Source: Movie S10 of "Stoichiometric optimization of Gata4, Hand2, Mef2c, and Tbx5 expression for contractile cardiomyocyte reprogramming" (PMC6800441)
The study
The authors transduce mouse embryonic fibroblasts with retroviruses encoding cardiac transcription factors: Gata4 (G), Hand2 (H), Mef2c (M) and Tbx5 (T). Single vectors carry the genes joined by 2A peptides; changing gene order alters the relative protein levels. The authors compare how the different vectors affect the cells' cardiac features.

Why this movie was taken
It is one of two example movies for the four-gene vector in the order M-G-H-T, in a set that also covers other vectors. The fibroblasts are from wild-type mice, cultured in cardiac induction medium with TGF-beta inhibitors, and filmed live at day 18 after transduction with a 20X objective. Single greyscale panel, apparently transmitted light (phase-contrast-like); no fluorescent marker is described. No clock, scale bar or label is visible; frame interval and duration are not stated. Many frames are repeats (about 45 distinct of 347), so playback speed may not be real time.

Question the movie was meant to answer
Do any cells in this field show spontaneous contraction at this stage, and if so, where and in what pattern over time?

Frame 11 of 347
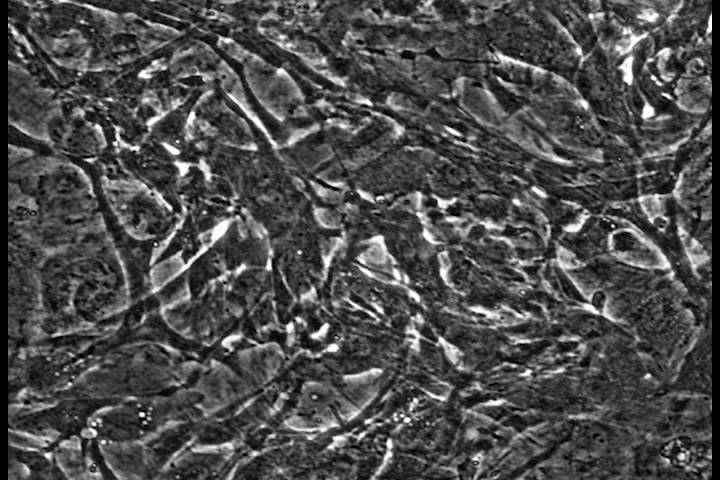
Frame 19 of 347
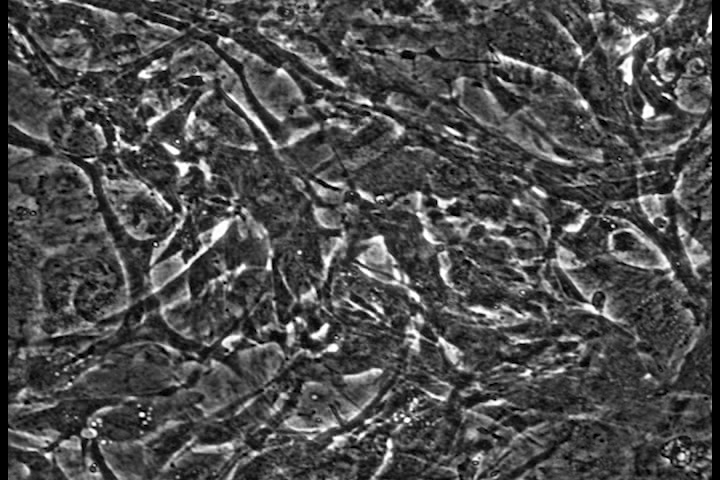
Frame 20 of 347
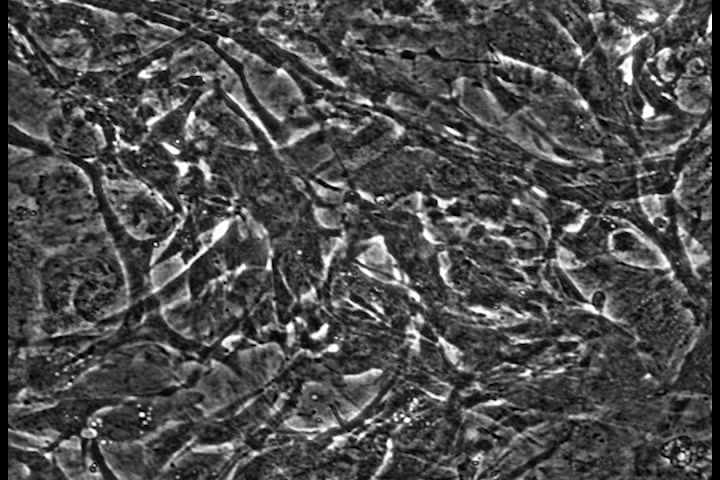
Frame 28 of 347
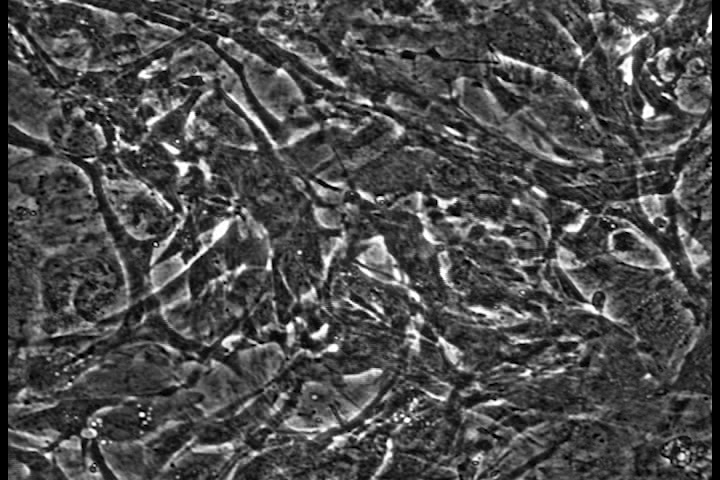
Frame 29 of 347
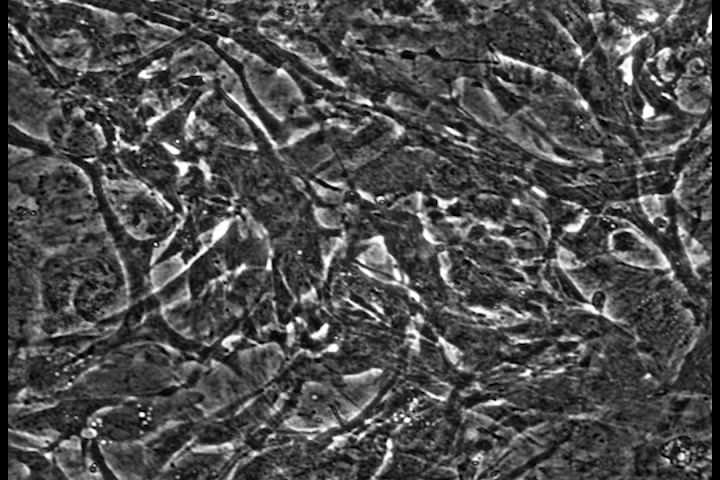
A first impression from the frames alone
Apparently unrelated twitches may belong to one repeating order, about six exposures long. Taking the 13 distinct exposures in order, several sites recur six exposures apart. The smooth-bodied border moves at exposures 2 and 8 (frames 11, 65), and the dark cell shortens at 3 and 9 (frames 20, 74). The branched cell shortens at 6 (frame 46), and its upper arm makes a weaker partial shift at 12 (frame 101). The slender cell lengthens out of the opening exposure, a border beside it shifts at exposure 7 (frame 56), and it shortens at 13 (frame 110), so exposures 1, 7 and 13 could share a phase. Independent pacemakers should drift relative to each other, whereas a stable order would suggest a common rhythm with fixed delays. The evidence is incomplete: each site has at most two or three events, the branched repeat is partial, and the packed cells farther out and the fibrous cell do not follow the pattern. Sparse sampling could also alias faster beats into an apparent six-exposure cycle. The shared rhythm is inference.

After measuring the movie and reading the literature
Six-picture rhythm fits one patch, not field
In a short film of reprogrammed heart-like cells, one central patch repeats its contraction six pictures later, but only 4 of 29 other moving sites do, so the clip does not support one shared rhythm across the field.

Do scattered twitches in a field of reprogrammed fibroblasts follow one rhythm? A shared rhythm would suggest linked cells; different rhythms would suggest cells pacing themselves. The decisive test, phase locking over many beats, cannot be run: the file is 13 exposures looped three times, so each site gives one to four events.

The movement itself is real. There is no drift, and activity sits in local patches. A weak global change at exposures 1 and 8, shared with sister movie S9, is probably a compression refresh and is far too small to make the twitches.

Half of the first reader's pattern holds. The border under the smooth cell moves at exposures 2 and 8, and the dark cell at 2-4 and 8-10, with closely matching images (r up to 0.97). These sites adjoin, so they are best counted as one cell or one coupled group.

The other half fails. The slender cell returns at exposures 1, 5, 9 and 13, and exposure 7 is opposite in shape (r=-0.57). The branched cell contracts strongly once, and its faint shift at 12 does not match (r=0.29).

Counting every moving site, a matching six-exposure repeat occurs in 7 of 32: 3 of 3 in the central patch and 4 of 29 outside. Fifteen sites do not repeat at all, and ten repeat only at other intervals. Measured over tiles, lag six is strong in the patch (0.39, where 1 is chance) and at chance outside (1.00, p=0.48). The patch was outlined after seeing the map, so its own p value is only descriptive.

Some results go against fully separate cells. Four outside sites share the six-exposure interval, a far-left spot fires at 2 and 8, and eight outside sites repeat at eight exposures, in differing phases. A partial subgroup is therefore possible.

In calcium movie S3, with the same vector, two strong cells change offset from +2 to -5 frames. Among six bright sites, zero-lag correlation is at most 0.45, though 1 of 15 pairs reaches 0.73-0.83 when shifted. S7, S8 and S9 were examined less closely.

Seen: one patch with a six-exposure repeat, and a majority of sites without one. Untested: pacemakers, coupling, and whether the border is pulled passively. The paper counts beating loci and, in the passages and Figures 1-4 examined, gives no rhythm. Varied firing in such cells is already published (PMC4579788). The finding is ordinary.

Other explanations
1) Common rhythm with fixed delays across the field (about 5%). For: 7 of 32 sites at six. Against: 10 of 17 repeating sites show no six-exposure match; lag 6 outside is at chance.
2) Partial subgroup: centre plus a few outside sites share the rhythm (about 15%). For: (331,317) and (642,209) at 4 and 10, (169,205) at 2 and 8. Against: two events each, and (180,225) matches 2-10 as well as 2-8.
3) Aliasing of faster beats (about 10%, may coexist). For: many events last one exposure; timing unstated. Against: dark cell and border rise and decay over several exposures. It cannot be tested in this file.
4) Codec refresh (about 1% as cause of the events). For: exposures 1 and 8 change globally in both S10 and S9 at the same frames, consistent with keyframes. Against: static-area change is a few tenths of a grey level, against 12-14 at the sites.
Within the patch: one cell or several coupled cells cannot be told apart; the 2-3-4 sequence fits both.

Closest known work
Nearest: PMC4579788 (opened by keyword). Same: beating cells made from mouse embryonic fibroblasts with GHMT-based mixes; firing frequency and shape varied between cells; connexin-43 at cell borders. Differs: no map of beat order in the passages read. What is left as new: only the description of one patch's interval in this clip.
PMC517946 (opened by keyword): two rat heart cells beat independently and synchronise about 90 minutes after contact. Differs: primary cells, controlled geometry.
PMC8178324 (opened by keyword): mouse primary single-cell intervals from 0.12 to 5.3 s; clusters share one interval. Differs: not reprogrammed.
PMC7810870 (abstract only, not opened): fat-derived beating cells with synchronised calcium oscillation; the opposite case.

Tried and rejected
Loops as extra cycles: exact copies. Drift and brightness: absent. Codec refresh: present, too small. An eight-exposure field rhythm: 8 of 29 outside sites and tile distance 0.68 (p about 0 by shuffling), but it was chosen after the fact, phases differ, and the strongest tile pair (5,13) is largely of quiet exposures. Not claimed, not excluded for a subgroup. A check failed on a code error and was rerun as 38. Clusters may merge or split cells.

